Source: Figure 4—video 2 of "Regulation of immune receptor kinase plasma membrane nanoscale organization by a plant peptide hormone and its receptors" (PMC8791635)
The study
The authors image immune receptor kinases at the plasma membrane of living Arabidopsis thaliana seedlings, and test what the receptor kinase FERONIA (FER), the cell wall LRX proteins and the peptide hormone RALF23 do to how these receptors are arranged and move.

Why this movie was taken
It is part of the RALF23 treatment tests, here in fer-4, a knock-out of FER, which was already known to perceive RALF23. FLS2, the receptor for bacterial flagellin, is tagged with GFP under its native promoter (shown in grey). The view is the surface of cotyledon epidermal cells of 5-day-old seedlings, by variable angle TIRF microscopy. Left: fer-4 without RALF23; right: fer-4 with RALF23 (1 µM in the paper's treatments, imaged 2–30 min afterwards). Red lines, seen in the last frame, are not explained in the caption; they are probably single-particle tracks. 5 frames per second; printed clock 0.0 to 19.8 s. Scale bar 2 µm.

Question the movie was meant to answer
How do FLS2-GFP particles behave at the plasma membrane of fer-4 cells with and without RALF23?

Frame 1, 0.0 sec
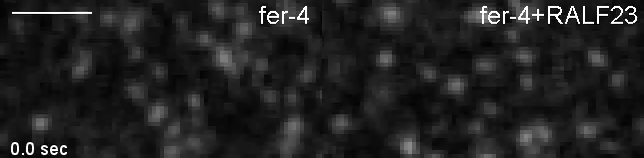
FLS2, the receptor kinase that binds bacterial flagellin, sits in the plasma membrane of these cotyledon epidermal cells in discrete foci rather than as an even sheet. In both fer-4 cells, FLS2-GFP forms scattered spots of unequal brightness over a dim background. Each spot is blurred to about the optical limit, so it probably marks a nanodomain holding one or more receptors, and the brighter ones may hold more or be unresolved neighbours.

From other work, flagellin makes FLS2 pair with its co-receptor BAK1; FER supports this assembly, while RALF23, perceived by FER, inhibits it. Plant membrane proteins generally diffuse slowly, held back by the cell wall, membrane lipids and probably the cortical cytoskeleton. LRX proteins in the wall also bind RALF peptides, so RALF23 could in principle reach the membrane by a route other than FER. Removing FER tests this: if RALF23 acts on FLS2 through FER, the treated cell should behave like the untreated one.

RALF23 was added minutes before imaging, so clock zero already shows the treated state. Spots look broadly similar in density and size in the two cells, with slightly more isolated ones after RALF23, which could be simple cell-to-cell variation. A single frame says nothing yet about mobility.

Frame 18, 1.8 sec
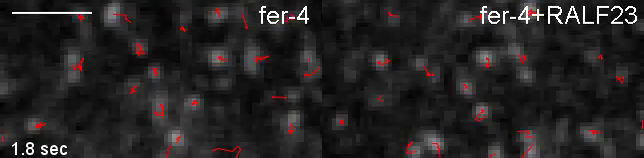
FLS2 moves little in either fer-4 cell: over nearly two seconds most foci wander around where they started instead of crossing the membrane. The lines lengthen with the spots, which supports reading them as particle tracks. Most are compact tangles a few tenths of a micrometre across, partly localisation error, while a few stretch further, the longest, about 0.7 µm, in the untreated cell. With RALF23, one focus slides away, doubles back and ends near its start. Such back-and-forth paths fit slow, confined diffusion, probably imposed by the wall and nanodomain surroundings; motor-driven transport would give straighter runs.

Foci also brighten, fade and appear within fractions of a second, leaving some tracks without a clear spot. Fluorophore blinking or bleaching, receptors passing each other, or small changes in depth are likelier than endocytosis, which usually takes longer.

Compact and longer tracks occur in both cells, so RALF23 has no obvious effect on FLS2 mobility without FER so far, though these few short tracks could hide a modest one.

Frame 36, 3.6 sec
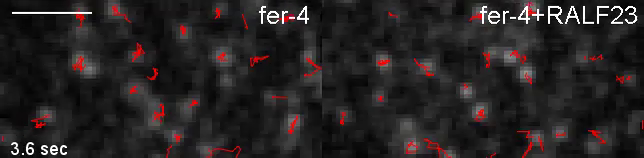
FLS2 stays mostly confined in both fer-4 cells: over another 1.8 s, many tracks thicken into denser tangles instead of spreading steadily outward. In the untreated cell, one focus revisits a patch about 0.2 µm wide, so it is probably trapped in a nanodomain or held by the wall, though localisation error contributes. A neighbour drifts along a curve of roughly 0.3 µm, then its signal is lost by about 3 s and its track stops growing but stays on display, so tracks accumulate. Bleaching, blinking or failed detection could explain that loss; it is not evidence of internalisation.

A few receptors range further. The long path noted earlier in the untreated cell stands still until about 3 s, then gains roughly 0.15 µm at one end, where a spot has brightened, so the same receptor may have resumed moving or a second one been added to its track. With RALF23, several paths lengthen, some to around half a micrometre, so longer excursions are not peculiar to the untreated cell. The mix of confined and wandering FLS2 still looks similar, consistent with RALF23 needing FER to alter its mobility, but one pair of cells cannot establish that.

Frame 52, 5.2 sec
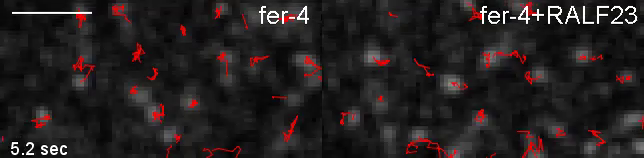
FLS2 alternates between staying put and shifting in short steps. In the RALF23-treated cell, one tightly confined focus moves about 0.3 µm sideways between 4.0 and 4.4 s, then dwells at its new position, where its track knots up again. That would fit a receptor cluster leaving one confining patch and settling in the next, although a second particle appearing nearby could look the same.

Similar steps occur without RALF23, where two foci gain extensions of several tenths of a micrometre late in the interval. One is a straight line toward a neighbouring spot already visible at 3.6 s, so the tracking may have switched particles. The path of about 1 µm after RALF23 carries the same doubt, because it forms where two foci lie close together and a broader patch of signal brightens between them around 4.4 s.

In the untreated cell, an elongated signal appears and is gone by 5.2 s. Both diffuse signals are probably internal membrane or moving compartments just under the surface. Both cells still show confinement with occasional steps, giving no clear RALF23 effect without FER.

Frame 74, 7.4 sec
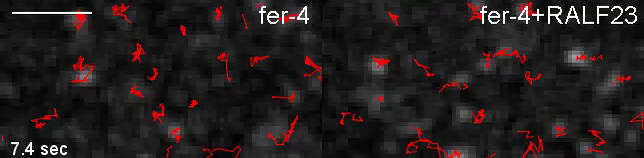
FLS2 remains largely confined in both fer-4 cells, and what changes most is which receptors are visible. In the untreated cell, a focus next to the treated panel stays within a few tenths of a micrometre while its track thickens, then dims and is gone by 7.4 s. Another, near the scale-bar side, drifts about 0.4 µm by 6.4 s before it also disappears. With RALF23, a bright, broad spot fades sharply between 6.8 and 7.0 s, while another brightens almost in place. Changes this fast, in both directions, probably reflect blinking, bleaching or brief overlap of receptors rather than uptake. The treated focus that stepped earlier does move, creeping on by about 0.3 µm between 5.6 and 6.8 s before its signal is lost.

Confinement also outlasts the flicker: with RALF23, one focus dims and recovers beside the same thickening track.

Fewer distinct foci remain untreated at 7.4 s, but that could be bleaching or focus. There, a broad haze about a micrometre across brightens from about 6.4 s, probably internal membrane or cytoplasm coming close under the surface, and the track growing inside it is therefore doubtful. Mobility still shows no clear RALF23 effect without FER.

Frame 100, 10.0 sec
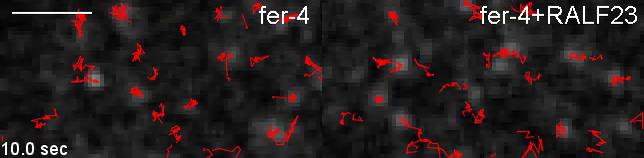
FLS2 repeats its stop-and-go motion in both fer-4 cells, with the dwell after a step lasting longer than the step itself. With RALF23, one focus holds still until 8.2 s, shifts about 0.4 µm by 8.6 s, then jitters at its new site until 10.0 s. Another extends its track by a few tenths of a micrometre before settling. In the untreated cell, a focus drifts about 0.3 µm by 8.2 s and also stays put afterwards. This probably reflects receptors slipping between patches of membrane that hold them, though a switch between neighbouring particles could mimic the faster jump.

Elsewhere, compact tracks thicken in place in both cells. One RALF23-treated focus starts a new track, moves slightly, pauses, then loses its signal there by 10.0 s; a dim spot nearby leaves open whether it moved or went dark.

Because steps and dwells occur with and without the peptide, FLS2 mobility still shows no clear RALF23 response in the absence of FER.

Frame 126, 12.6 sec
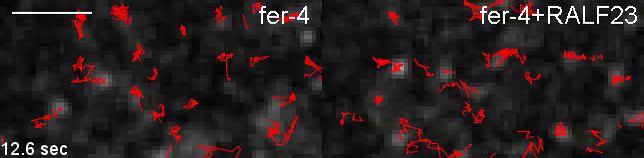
FLS2 shows its two modes of motion side by side in the RALF23-treated fer-4 cell. One focus stays trapped for the whole interval, its track filling into a knot about 0.3 µm wide. Another, settled beside its long earlier path, drifts out by roughly 0.5 µm over 2.6 s. Its signal is lost around 12.2 s and a spot returns next to the track's end by 12.6 s, so blinking is likelier than uptake. The gradual drift suggests slow diffusion out of a weakly confining patch, without needing a particle switch. A third focus appears nearby around 11.2 s and shifts sideways before a track is assigned to it; it may be a receptor already visible at 10.4 s.

In the untreated cell, one focus creeps a few tenths of a micrometre, and another appears by 11.2 s and then stays nearly still. A broad haze brightens and fades around one tangle, probably internal membrane or a change in focus, making that track less reliable.

Both modes persist without FER, with no clear RALF23 effect.

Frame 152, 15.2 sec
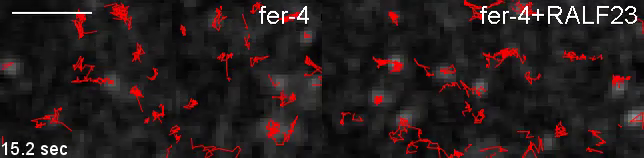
FLS2 shows both escape and return in the RALF23-treated fer-4 cell. The focus that had filled a dense knot does not simply fade: between 12.8 and 13.8 s it shifts gradually by about 0.4 µm, dimming on the way, then stays at its new site to 15.2 s, as if it had slipped from one confining patch into another. A second particle lighting up there cannot be excluded. The focus that had drifted out beside the long path turns back: it reaches its furthest point around 14.0 s, dims at 14.8 s, and a spot then lies within about 0.15 µm of where the drift began, by 15.2 s. Such wandering without a preferred direction fits slow diffusion, not transport. Elsewhere a focus brightens again over its old compact track, suggesting a receptor stayed there or a new one occupied the same patch.

In the untreated cell, one focus under the genotype label hardly leaves its patch, its new track spanning less than about 0.2 µm. A brighter one beside the treated panel lights up by 13.2 s and scarcely moves until it dims around 15.2 s, and another appears at the opposite edge of the imaged field by 14.2 s. Recovery from a dark state, rise into the illuminated layer or diffusion from outside the field could each explain such arrivals; secretion is possible but not shown.

Some new untreated tracks lie within haze and are weak evidence of motion. The comparison still shows no clear FER-independent RALF23 effect.

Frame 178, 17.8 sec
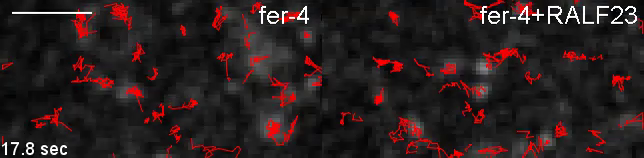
FLS2 shows tight trapping and slow drift side by side in the RALF23-treated fer-4 cell. The focus that had escaped its knot now moves less than about 0.1 µm from 15.2 to 17.8 s, so its new site holds it firmly. One focus near the path about 1 µm long also barely moves, while a second shifts toward it by roughly 0.3 µm, ending about 0.6 µm away, and a third wanders back and forth inside a patch about 0.3 µm wide. The focus that had returned beside the other long path wanders off again, by about 0.4 µm in a new direction. Confinement therefore probably varies with local membrane, wall contact or receptor cluster size. Some other foci, including one bright at 15.2 s, go dark within half a second, most simply by blinking or bleaching.

In the untreated cell, one persistent focus also stays near its earlier track. A broad haze spreads below the genotype label and roughly doubles in brightness there, probably moving internal membrane or cytoplasm just under the surface. The straight track that appears near it by about 17 s, and the knot filling inside it, may therefore not be plasma-membrane FLS2.

The comparison still gives no clear sign of a FER-independent RALF23 effect.

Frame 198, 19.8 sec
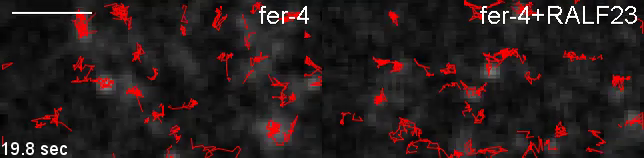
FLS2 ends the movie still mostly confined in both fer-4 cells. With RALF23, one focus seems to stray about 0.2 µm around 18.4–18.6 s, dims, is back by 19.0 s, then shifts slightly to the other side by 19.8 s. This could be a receptor exploring a small membrane area and turning back at its edges, but the excursion points toward a neighbour only about half a micrometre away, with faint signal between them, so the two may have been mixed. That neighbour, beside the path about 1 µm long, dims and brightens repeatedly within about 0.2 µm, which favours blinking or focus changes over uptake.

Without RALF23, one focus knots up at the end of an earlier track, and the tangle within the persisting haze grows little and may not be plasma-membrane FLS2. A straight new track near the top has no clear spot, so it is weak evidence of motion.

Across 20 s, both cells mix trapping with occasional steps, and the treated foci range at most slightly further. That is consistent with RALF23 needing FER for most of its effect on FLS2 mobility, but proof requires many cells and a wild-type comparison showing the peptide is active.

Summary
FLS2, the flagellin receptor, sits in the plasma membrane of these fer-4 cells in discrete foci (0.0 s), probably nanodomains holding one or more receptors. Over 20 s most foci jitter within patches a few tenths of a micrometre wide, so their tracks thicken into knots instead of spreading (3.6 to 19.8 s). Some wander further or shift by 0.3–0.5 µm and settle again, as after RALF23 at 4.0–4.4 s, 8.2–8.6 s and 12.8–13.8 s; untreated foci also take short steps and then dwell (by 8.2 s). The cell wall and the local membrane probably hold the receptors, letting them escape occasionally. Foci appear, flicker and vanish within fractions of a second, more likely through blinking, bleaching or focus changes than uptake. Clear foci fall by about half in both cells (roughly 15–17 to 8), sooner in the untreated one, probably largely through bleaching. Diffuse signal, probably internal membrane, makes some tracks unreliable: in the untreated cell from about 6.4 s onward, and in the treated cell between about 3 and 12 s.

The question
Partly answered. Without FER, FLS2 foci are mostly confined, with occasional steps or slow drift, and RALF23 causes at most a small change. Re-tracking the visible foci gives an apparent diffusion coefficient of about 0.005–0.006 µm²/s untreated and 0.007–0.008 after RALF23, near the 0.005 reported for FLS2-GFP in hypocotyl cells (PMC6601011). The difference depends on the tracking settings and is within what cell-to-cell variation could produce. In the companion wild-type movie, the same measurement rises from about 0.002–0.004 to 0.008–0.010, so the peptide is active and its effect is clearly larger when FER is present. The result fits RALF23 acting on FLS2 mainly through FER. Alternatively, losing FER may already have loosened FLS2, leaving RALF23 less to change; these movies do not settle that. One pair of cells per genotype cannot exclude a modest FER-independent effect; diffusion coefficients from many cells are needed.

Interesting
1. FLS2 dwells, steps and dwells again in both cells, and one treated focus wanders out by about half a micrometre and comes back (10.0–15.2 s). Receptors may hop between confining patches whose hold does not require FER. Moderately sure, since particle switching can mimic steps. Disturbing the wall or cytoskeleton makes FLS2 more mobile in other work (PMC6601011); repeating that in fer-4, with sparse photoconvertible labelling, would show what sets the patches.

2. Foci dim and return at nearly the same spot (treated, around 15 s and 18–19.8 s). Either one receptor blinks while trapped, or a lasting site captures successive receptors. Slower imaging has attributed sudden appearance and loss of FLS2 clusters to secretion and uptake (PMC5383397), which I cannot separate here. Bleaching single foci and timing their recovery, or two-colour FLS2 labelling, would help.

3. A broad haze brightens and spreads beneath the untreated membrane (6.4–19.8 s), and a smaller diffuse patch comes and goes in the treated cell (about 3–12 s). They could be endosomes or secretory compartments carrying FLS2, or simply out-of-focus cytoplasm. Low confidence, and since both cells show such signal, nothing here ties it to RALF23. Endosome, Golgi and ER markers imaged alongside FLS2-GFP in many cells would identify it.

